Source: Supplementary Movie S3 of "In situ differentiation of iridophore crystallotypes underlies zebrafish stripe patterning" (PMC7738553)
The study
The authors ask how iridophores, the light-reflecting pigment cells of zebrafish skin, come to occupy both the light interstripes, where they are densely packed, and the dark stripes, where they are loosely arranged and stellate. They use time-lapse imaging, cell marking and other methods.

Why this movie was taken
It is one of several cropped regions, selected from larger fields of view to highlight specific cell behaviours. It shows a prospective stripe region of a Tg(pnp4a:mem-Cherry) fish, imaged ex vivo in its tissue environment on a spinning disk confocal. Membrane-targeted mCherry is driven by pnp4a regulatory elements and labels iridophores. It is a single panel in greyscale that appears inverted, so darker means more mCherry. The densely packed dark cells along the top are presumably interstripe iridophores. Coloured arrowheads (orange, purple) mark cells the authors followed. The methods give one frame every 5 min for 15 h, which fits the 181 frames. Exact stage and scale are not stated for this movie.

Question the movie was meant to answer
What do pnp4a-expressing cells in the prospective stripe do over time, and how do labelled cells come to be there?

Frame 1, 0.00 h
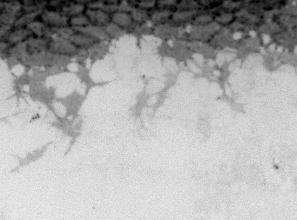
Zebrafish stripes arise from interactions among melanophores, xanthophores and iridophores. Iridophores reflect light from stacked guanine crystals, and pnp4a encodes a purine-metabolism enzyme linked to making that guanine. The reporter therefore marks the membranes of cells that have switched on an iridophore programme, though weak pnp4a activity in other pigment-lineage cells is possible. Other skin cells, including any melanophores that lack the reporter, are invisible here, so the pale area is not empty tissue.

The movie can help separate two routes into the stripe: interstripe iridophores may loosen and migrate in, or unpigmented progenitors may switch on pnp4a where they already sit. Migration predicts labelled cells leaving the sheet; local differentiation predicts faint cells darkening in place.

At the start, the presumed interstripe iridophores form a tightly packed sheet with strongly labelled borders, probably where neighbouring membranes abut. At its ragged margin, more weakly labelled cells join in an open network and extend tapered processes into the prospective stripe. Farther out, one spindle-shaped cell lies apart from the sheet, and a few very faint elongated cells are just detectable. These could be early in reporter expression, thinly spread or slightly out of focus; one frame cannot reveal their origin.

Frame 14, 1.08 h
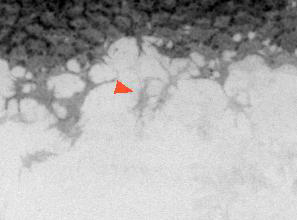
The iridophore-lineage cells at the margin are remodelling their processes much faster than they move their bodies, so this hour shows probing of the surroundings but no cell leaving the interstripe sheet. The isolated spindle-shaped cell keeps its long outer process for about half an hour, then pulls most of it in and becomes short and ragged, with only slight displacement. The network cell nearest to it loses its long tapered tip within the first ten minutes, while the cell at the opposite end of the margin replaces a simple process with several fine branches. Such turnover probably reflects local actin-driven extension and retraction.

Neighbouring marginal cells put out thin arms that bridge and enclose rounded, unlabelled spaces. Unlabelled cells could occupy these spaces, or tension could curve the edges.

The authors now mark a weakly labelled cell just outside the sheet. It stays in place and does not clearly gain mCherry, so neither migration nor local differentiation is yet favoured.

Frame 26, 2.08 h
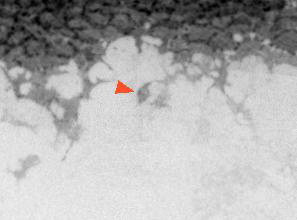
Two iridophore-lineage cells almost certainly divide at the ragged margin, so new labelled cells arise here without any cell leaving the sheet. From 1.17 h one cell at the sheet's edge and one in the adjoining network each gather into a round body with a dense mCherry rim, as a spread cell does when it rounds for mitosis. The network cell is two smaller bodies by 1.33 h; the edge cell elongates at 1.42 h, is crossed by a new border at 1.50 h, and both pairs flatten by about 1.67 h. Chromosomes are unlabelled, so mitosis is inferred from this sequence. The brief darkening is probably membrane gathered into a smaller outline, not a rise in pnp4a expression.

The marked weakly labelled cell keeps a long, thin process toward the prospective stripe for most of the hour, loses it between about 1.75 and 2.08 h and becomes compact with a denser outline. Its fine links to the network fade, so it may be detaching, or rounding as the other two did.

The isolated cell, after a brief re-extension, shortens, turns and shifts less than a body length outward. Elsewhere, arms retract and a bridge between two unlabelled spaces opens, so these contacts are temporary.

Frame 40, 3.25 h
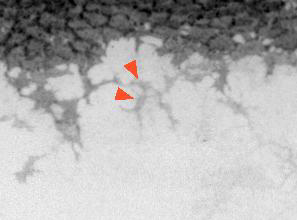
The marked, weakly labelled cell has almost certainly divided, adding a pnp4a-expressing cell just outside the interstripe without any cell leaving the sheet. At 2.25 h it is a compact, nearly round body with a dense rim; at 2.33 h two bodies lie in its place, one nearer the sheet and one farther out, and the authors mark both. Chromosomes are unlabelled, so mitosis is again inferred from rounding and splitting. The daughters are pale again by 2.50 h, which supports concentrated membrane over increased expression and makes the cell's earlier compaction mitotic rounding.

The daughters then spread, probably rebuilding their adhesions and cytoskeleton. By 3.25 h the outer one has a thin process toward the stripe and another curving around an unlabelled space; they remain close together. Local proliferation thus supplies labelled cells outside the sheet as well as at its edge, alongside any migration or differentiation.

A neighbouring cell also extends a branched process outward, while the isolated cell changes shape with little net movement.

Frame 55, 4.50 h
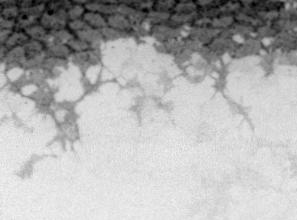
A second iridophore-lineage cell outside the sheet, in the network bridging toward the stripe, almost certainly divides in place. It tightens by 3.67 h into a compact body with a dense mCherry rim at 3.83 h, then constricts at 3.92 h into two lobes, one nearer the sheet and one farther out. The two are distinct, paler bodies at 4.00 h and are flattening back into the network by 4.08 to 4.17 h. Each lobe is smaller than the rounded parent, as daughters should be, although a nuclear marker would be needed to prove it.

The first marked cell's daughters separate: by about 4.25 h a gap lies between them, the sheet-side daughter having attached to the nearest network arm. The outer one joins a neighbour through an arched process, which then thins, and both stay weakly labelled. A network cell beside them throws fine, straight strands to the sheet, subdividing an unlabelled space. The isolated cell regrows a long arm toward the network while its body stays put. No cell visibly leaves the interstripe, so local proliferation remains the best-supported source.

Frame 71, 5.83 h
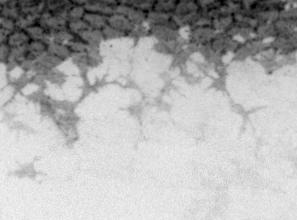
A network cell beside the sheet almost certainly divides, adding to the evidence that iridophore-lineage cells are produced locally. Its mCherry condenses into a compact, dense-rimmed body by 5.17 h, sharpest at 5.42 h. At 5.50 h this pinches into two smaller bodies, which pale from 5.58 h, unequally, and by 5.83 h both have flattened into the network. The brief darkening again fits membrane gathered by mitotic rounding better than a rise in pnp4a expression.

At the opposite end of the margin, the spindle-shaped cell tied to a marginal cell by a thin strand puts out a broad side branch from about 5.0 h and becomes a branching hub. Its body already lay beyond the sheet at the start, joined by the same kind of strand, so this is a resident cell changing shape and not one moving out.

The earlier daughters stay weakly labelled near where they formed. The isolated cell retracts its long arm and becomes stellate in place, while a lobe from the sheet begins to subdivide an unlabelled space.

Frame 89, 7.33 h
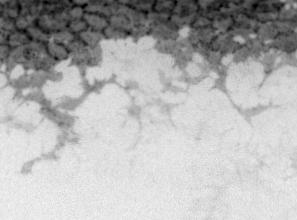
The isolated cell is reconnecting with the network instead of moving deeper into the prospective stripe. It flattens around 6.33 h, then from 6.58 h sends an arm toward the nearest network cell, which has spread a ragged foot in its direction. By 7.08 h the two appear joined, and by 7.33 h the isolated cell's outer body has shrunk while the arm has thickened, so cytoplasm and membrane are probably shifting toward the network. Contact-guided movement would fit; fusion need not be involved, and overlapping processes could look the same.

The branching hub keeps its strand to the marginal cell, shortens its process toward the stripe and thickens its side arm by 7.33 h, so it is changing shape where it sits. The sheet lobe briefly bridges its unlabelled space at 6.58 h, then withdraws, so that subdivision was transient. A slit opens between two network arms, probably separate cells. The earlier daughters stay weakly labelled near their birthplace, with no clear new division.

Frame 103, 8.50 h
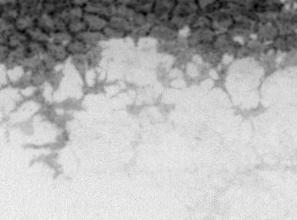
The isolated cell completes a short migration toward the network: from 7.33 to 8.08 h its body gathers at the network end of the arm it had sent out, roughly one interstripe-cell diameter from its former position, while the old outer end is drawn in as a tail. It touches the nearest network cell and then parts from it, the link thinning from 7.50 h and a gap being clear by 7.92 h, so the two are separate cells. The network cell builds a straight process alongside it by 8.33 h. Contact-induced retraction is possible, but ordinary process turnover would look the same.

Two cells of the interstripe sheet almost certainly divide. One at its edge takes on a dense mCherry rim at 7.50 to 7.67 h and is split by a new border at 7.75 h. Another, toward the other end of the sheet, has a dense rim at 7.75 to 8.08 h, gains a dividing border at 8.17 h and pales as two compartments by 8.50 h. Proliferation therefore continues within the packed sheet too.

The branching hub gains a second link to the margin, enclosing an unlabelled space. Deeper in the stripe, a faint elongated profile becomes detectable from about 7.92 h. It could be early pnp4a expression in place, or a cell entering focus.

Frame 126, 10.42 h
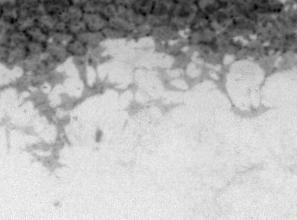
The iridophore-lineage cells keep consolidating their network while a different kind of motion passes through it. A compact, process-free, labelled body, far smaller than a spread iridophore, appears beside the network at 9.17 h, lies over or in it at 9.50 h, then along its outer flank, and reaches open stripe by 10.42 h. If it is one object, it covers about three interstripe-cell diameters in its first 40 min, much faster than any network cell, so it is probably a motile phagocyte carrying mCherry-labelled membrane, or drifting debris, rather than an emigrating iridophore. In zebrafish skin, macrophages are known to pull membrane vesicles on pigment-cell projections (PMC12491826), so such a carrier is plausible, but its identity is unmarked here.

The bridging cell and its neighbour merge their processes by 9.50 h into a broad arch that persists, its shape perhaps smoothed by tension. The isolated cell touches the network again from about 9.0 h, so their earlier parting was temporary. The hub stays anchored and the first daughters remain weakly labelled. The deep profile does not clearly darken, giving no support yet for local differentiation.

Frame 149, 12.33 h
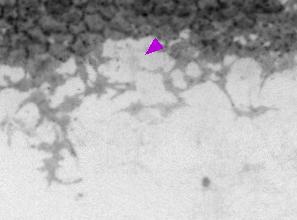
The authors mark, from 10.58 h, a very weakly labelled patch inside the pale bay beside the interstripe sheet, the first candidate for a cell switching on pnp4a where it already sits. Its diffuse mCherry rises slowly through the interval and is more evident by 12.00 to 12.33 h, although the sheet itself is not brightening and no cell visibly leaves it to supply the patch. Early expression is therefore a good explanation, but a thinly spread cell or a local focus shift would look similar.

The isolated cell lengthens into the stripe while still touching the network, reaching outward by 11.08 h and adding a fine, curved process by 12.33 h. Its body largely stays put, so this is probing rather than clear migration. The nearest network cell keeps its straight process, and another extends an arm around an unlabelled space. The hub loses its second link to the margin by 11.42 h but keeps its original strand.

The compact body turns toward the network at 10.75 h, reverses, then crosses several interstripe-cell diameters of stripe. This supports a motile phagocyte over debris, though its identity remains unmarked. The deep profile shrinks instead of darkening, further weakening it as a differentiating cell.

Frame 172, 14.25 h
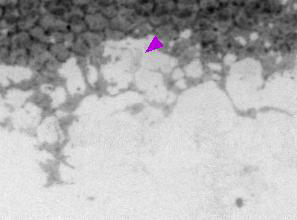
The branching hub, a resident of the prospective stripe's edge, almost certainly divides, again adding a labelled cell outside the sheet. It contracts from about 12.83 h, forms a swollen body with a dense mCherry rim at 13.00 to 13.17 h, and pinches into two lobes at 13.25 h while still elongated, so it divides without fully rounding. By 13.75 to 13.92 h a pale gap separates two bodies. The inner daughter keeps the strand to the margin; the outer one has none of its own and extends a long process away from its sister. They nearly touch again by 14.25 h, so they have not dispersed.

The patch marked in the pale bay increasingly resembles a weakly labelled cell, strengthening the case for pnp4a switching on in place. Its faint mCherry persists and thin labelled borders run from it around rounded unlabelled spaces by 14.25 h. The signal stays far below interstripe level, so a thinly spread cell or a neighbour's processes remain possible.

The isolated cell pushes its curved process outward until about 13.33 h, then largely withdraws it and becomes compact with short spikes, still touching its neighbour, which loses its straight process by 13.00 h. Nearby arms join to divide an unlabelled space. A compact body passes out of view and one returns, consistent with a wandering phagocyte.

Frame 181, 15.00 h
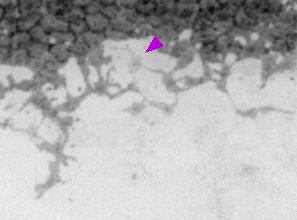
The cell marked beside the interstripe sheet now reads more clearly as a weakly labelled, branched cell, which strengthens the case for pnp4a switching on in place. Its faint body becomes better defined by 15.00 h, with a thin arm curving beneath the adjacent unlabelled space. The mCherry gain is small, so spreading or focus could still contribute.

The isolated cell pushes a broad arm deeper into the stripe from about 14.4 h, while the straight process at its junction with the neighbour, probably the neighbour's, gives way to short branches by about 14.67 h. The two stay joined, so this is still extension rather than departure. The hub's daughters remain side by side, the inner one still tied to the margin and the outer one holding its long process. The compact body changes shape and leaves view, as a wandering phagocyte might.

Over 15 h no cell visibly leaves the sheet. Division, both in the sheet and among cells already outside it, is best supported as a source of labelled cells, with local differentiation plausible; migration before or after filming remains possible.

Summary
Iridophores form a tightly packed sheet in the interstripe and a loose, more weakly labelled network at its margin. Throughout the 15 h the sheet keeps its packing while network cells extend, join and withdraw processes within tens of minutes. Cells repeatedly round up with a dense mCherry rim and are replaced by two bodies, almost certainly divisions. Five involve network cells outside the sheet: one beside it at 1.33 h, the cell the authors marked at 2.33 h, others at 3.92 and 5.50 h, and the hub in the prospective stripe's edge at 13.25 h. Three more are in the sheet or at its edge, at 1.50, 7.75 and 8.17 h. Daughters respread and mostly stay nearby. A cell isolated at the start migrates about one interstripe-cell diameter toward the network between about 6.8 and 8.1 h, meets it by 7.08 h, parts by 7.92 h, touches again from about 9.0 h, and is still attached at 15.00 h while reaching deeper into the stripe. From 10.58 h the authors mark a faint patch beside the sheet that slowly gains mCherry, probably a cell beginning to show pnp4a expression. Cells are thus added and processes turn over, while the packed and loose organisation is maintained.

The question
Largely. Labelled cells outside the sheet remodel, stay mostly local and divide repeatedly, so proliferation adds labelled cells there. This agrees with earlier time-lapse work in which stripe-region iridophores divided about ten times as often as interstripe ones (PMC6161917), although a few events in one crop cannot give a rate. Frames from 10.58 to 15.00 h support, but do not prove, pnp4a switching on in place: the patch's signal rises steadily while the sheet's does not, but the gain is small and spreading or focus could contribute. No cell visibly leaves the sheet, and the one clear body movement, by the isolated cell, is toward the network. Other work describes dense iridophores delaminating from the interstripe edge into the dark stripe (PMC4446668). The origin of cells already outside at 0 h is unknown, and one cropped region without lineage or nuclear labels cannot exclude migration before filming, elsewhere or later.

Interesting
First, network processes curve around rounded unlabelled spaces, and one large bay near the hub persists from 7.33 to 15.00 h. Unlabelled cells, perhaps melanophores, might shape the network; tension could do the same. The spaces are clear, their contents unknown. Adding a melanophore marker, then ablating those cells, would test this.

Second, the isolated cell moves to its neighbour, then repeatedly leaves and touches it. Contact might guide its spacing or direction, but random process turnover is equally possible, and this is one cell. Sparse two-colour labelling would separate the membranes, and ablating the neighbour would test whether its behaviour changes.

Third, a compact labelled body crosses the network from 9.17 h, turns and reverses near 10.75 h, then covers about seven interstripe-cell diameters between 11.25 and 12.67 h, much faster than any network cell. It could be a macrophage carrying iridophore membrane; I am moderately confident it is motile, but unsure of its identity. An mpeg1 reporter, followed by macrophage depletion, would test this.

